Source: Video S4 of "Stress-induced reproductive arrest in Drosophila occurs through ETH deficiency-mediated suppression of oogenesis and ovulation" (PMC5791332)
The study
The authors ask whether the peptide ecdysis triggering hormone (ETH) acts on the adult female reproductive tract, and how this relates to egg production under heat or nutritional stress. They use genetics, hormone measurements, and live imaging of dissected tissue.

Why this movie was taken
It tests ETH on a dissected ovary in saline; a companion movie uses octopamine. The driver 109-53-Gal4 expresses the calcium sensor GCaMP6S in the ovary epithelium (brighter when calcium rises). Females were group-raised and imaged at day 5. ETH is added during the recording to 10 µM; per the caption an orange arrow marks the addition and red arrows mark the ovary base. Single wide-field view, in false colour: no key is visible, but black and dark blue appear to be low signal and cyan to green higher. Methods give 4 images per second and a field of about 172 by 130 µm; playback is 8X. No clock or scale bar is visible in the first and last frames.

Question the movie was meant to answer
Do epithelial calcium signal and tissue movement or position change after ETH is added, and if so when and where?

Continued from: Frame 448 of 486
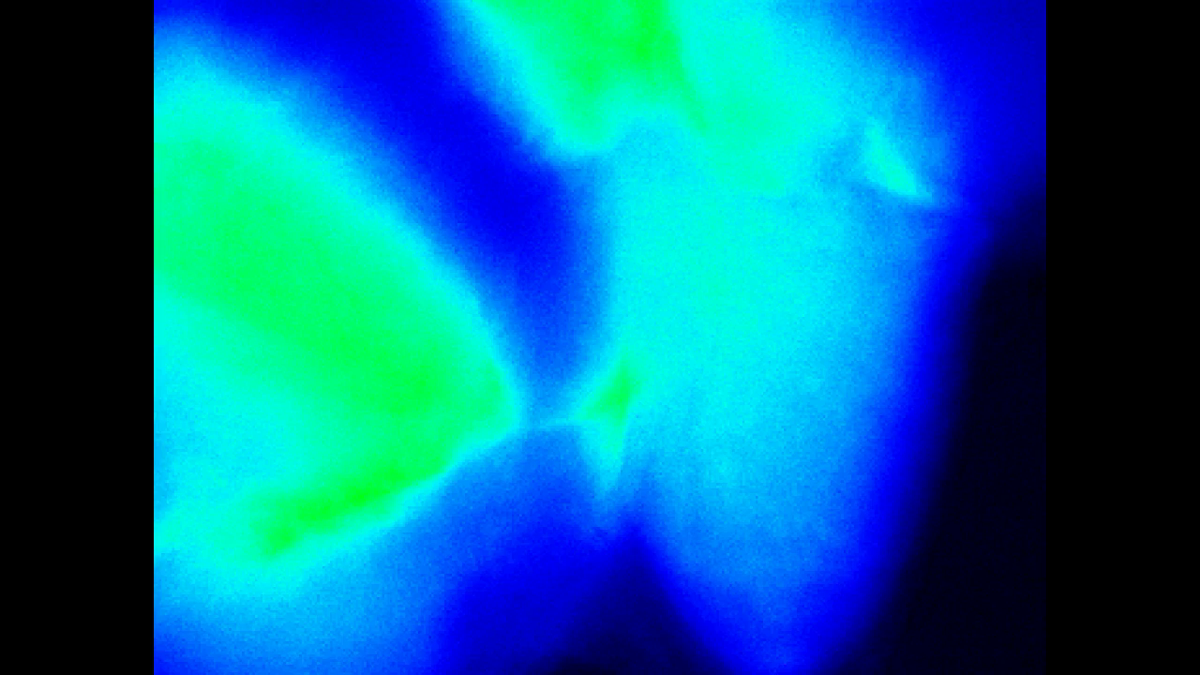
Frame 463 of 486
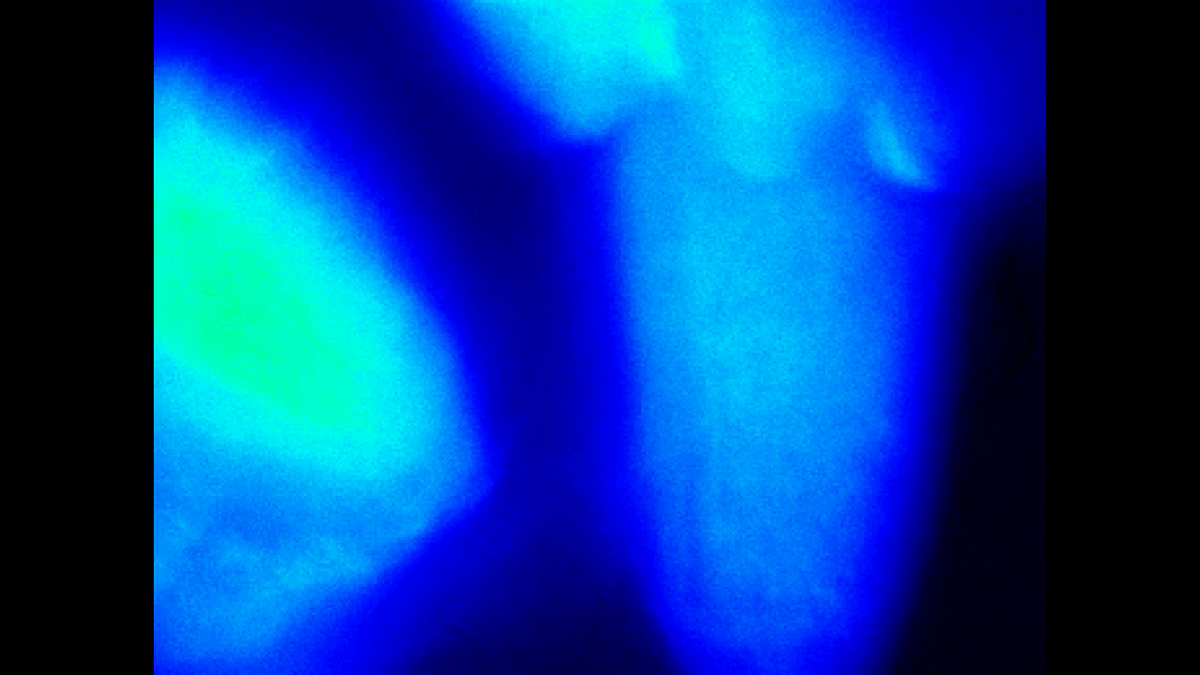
The ovary's strong contraction repeats before it lets go. If each frame is one acquired image, the oval body and strand release in one frame step, then snap back in the next almost as strongly, redrawing the bright fold on the lobe's near margin. After about a second of slack, three weaker pulls follow roughly half a second apart, and the strand and notch then fade within the last second. This is a bout of repeated sheath contractions, close to the limit of what four images per second can resolve. The oval body ends roughly 15 microns from its most contracted position, and streaked tissue reappears beneath it. The lobe's tip moves out of view while the base tissue and far fold retreat a few microns the other way, so the lobe has slid farther out past them; with its tip hidden, any true lengthening cannot be judged.

GCaMP6S falls and rises with each of these pulls in all parts and the haze, often within one frame. This sensor could hardly follow calcium that quickly, so bunching, focus or excitation probably contributes heavily. Movement remains the firmer response, and no egg is seen leaving.

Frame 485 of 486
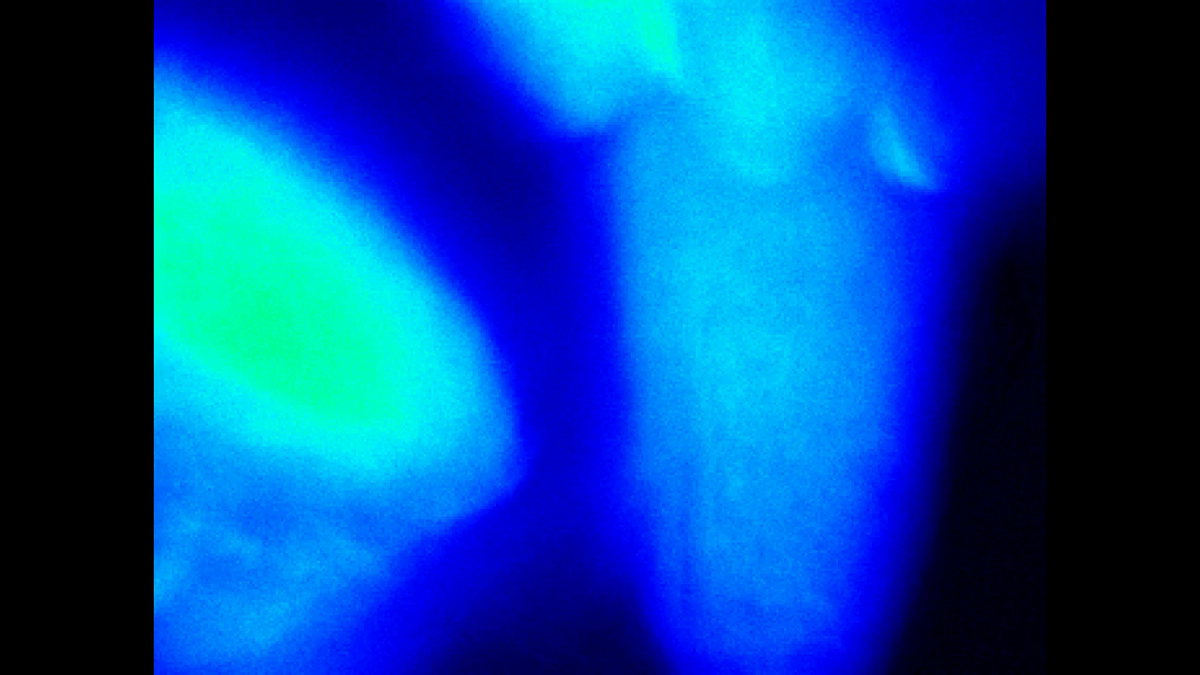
The ovary starts tightening again, with small pulls instead of one strong contraction. Over about 5.5 seconds, if each frame is one acquired image, the oval body moves several microns into the cleft, slips back slightly, advances further to about seven microns in all, then eases back by a micron or so. The streaked tissue moves partly with it, but the lobe and its far fold stay nearly in place and no strand or notch returns. Probably only the sheath around the oval shortens, though a pull from outside the view is possible.

GCaMP6S rises only slightly in the oval body, by a few percent. The base tissue instead flashes twice, by about a tenth, and the lobe brightens a little with it; the first flash fades within a second or so, and the second is still fading as the movie ends. Each begins within a frame or two, so small twitches are as likely as epithelial calcium.

The movie ends with recurrent contractions after ETH and no visible ovulation. Isolated ovaries can contract spontaneously in bouts (PMC1526757), and there is no saline-addition control here, so ETH is a plausible trigger rather than a proven one; a direct effect versus octopamine is unresolved.

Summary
Sheath muscle around the ovarioles and ovary can pull egg chambers toward the oviduct, while follicle-cell calcium helps trigger ovulation in other work. Here the ovary stayed nearly still for about 44 seconds until ETH was marked (frames 1–176), with only micron-scale drift. A synchronous brightening at frames 177–186 was almost certainly a light or excitation change during addition. If each frame is one acquired image, the base tissue began to slide and brighten slowly about 7–8 seconds later (from about frame 217), and twitches began near frame 240. A dense bout followed, with pulls about once a second (frames 248–279) and again at 288–295, tightening a strand, probably sheath, across the cleft. The lobe then slid out as one body, while the oval retreated and partly returned (to frame 333). Small jerks and two twitches came next (frames 334–371), then a second bout of brief pulls (frames 416–459), strongest at 448 and 450, and small pulls to the end (about 75 seconds after addition). No egg was seen leaving.

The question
The movie answers partly. Movement clearly changes after ETH: frames 1–176 are quiet, and repeated pulls involve the oval body, lobe and base from about frame 240 onward, in two main bouts. Separate recordings from the same study, of ovaries given ETH or octopamine, are also quiet before addition and active after it. None is a saline-addition control, and isolated ovaries can contract spontaneously, in bouts every 0.3–2.5 minutes (PMC1526757), so ETH is the likely, unproven cause. The calcium answer is weaker. GCaMP6S rises about 30% in the base tissue and 12% in the lobe by frame 248, and stays raised in the base between pulls, so a slow epithelial rise is plausible. The oval's interior does not rise. Most later flashes come and go with position within a frame or two, as bunching and focus would give; by contrast, the oviduct in the companion ETH recording brightens patchily over tens of frames. The movie cannot separate direct action from octopamine release.

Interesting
1. The lobe slides without measurably stretching: between pulls its interior and tip move together, by about 13 µm over frames 280–287, while the seam above hardly shifts, and it later slides partly back. Its tip lies roughly 35 µm farther out at frame 367 than at frame 1. Ovariole muscle runs around the tube, not along it (PMC1526757), so ring contraction may squeeze an egg chamber along its sheath, or a hold on it may ease. Sliding is fairly certain; the cause is a guess. Labelled muscle and chamber outlines in volume imaging would tell.

2. Pulls differ in reach: both parts join at frames 290, 448 and 450, but mainly the oval body moves at 334–343 and 468–480. Separate muscle units may be only intermittently coupled. I am moderately sure, since outside pulls are possible. Muscle-expressed GCaMP across the whole ovary, imaged faster than four frames per second, would test it.

3. At frame 485, the lobe and base are modestly brighter than at frame 1 while the oval is about 10% dimmer. Uniform excitation cannot explain opposite changes, so regional calcium is possible, but the parts have moved, and thickness or focus could suffice. My confidence is low. A calcium-insensitive red reference, with muscle contraction blocked, would test it.

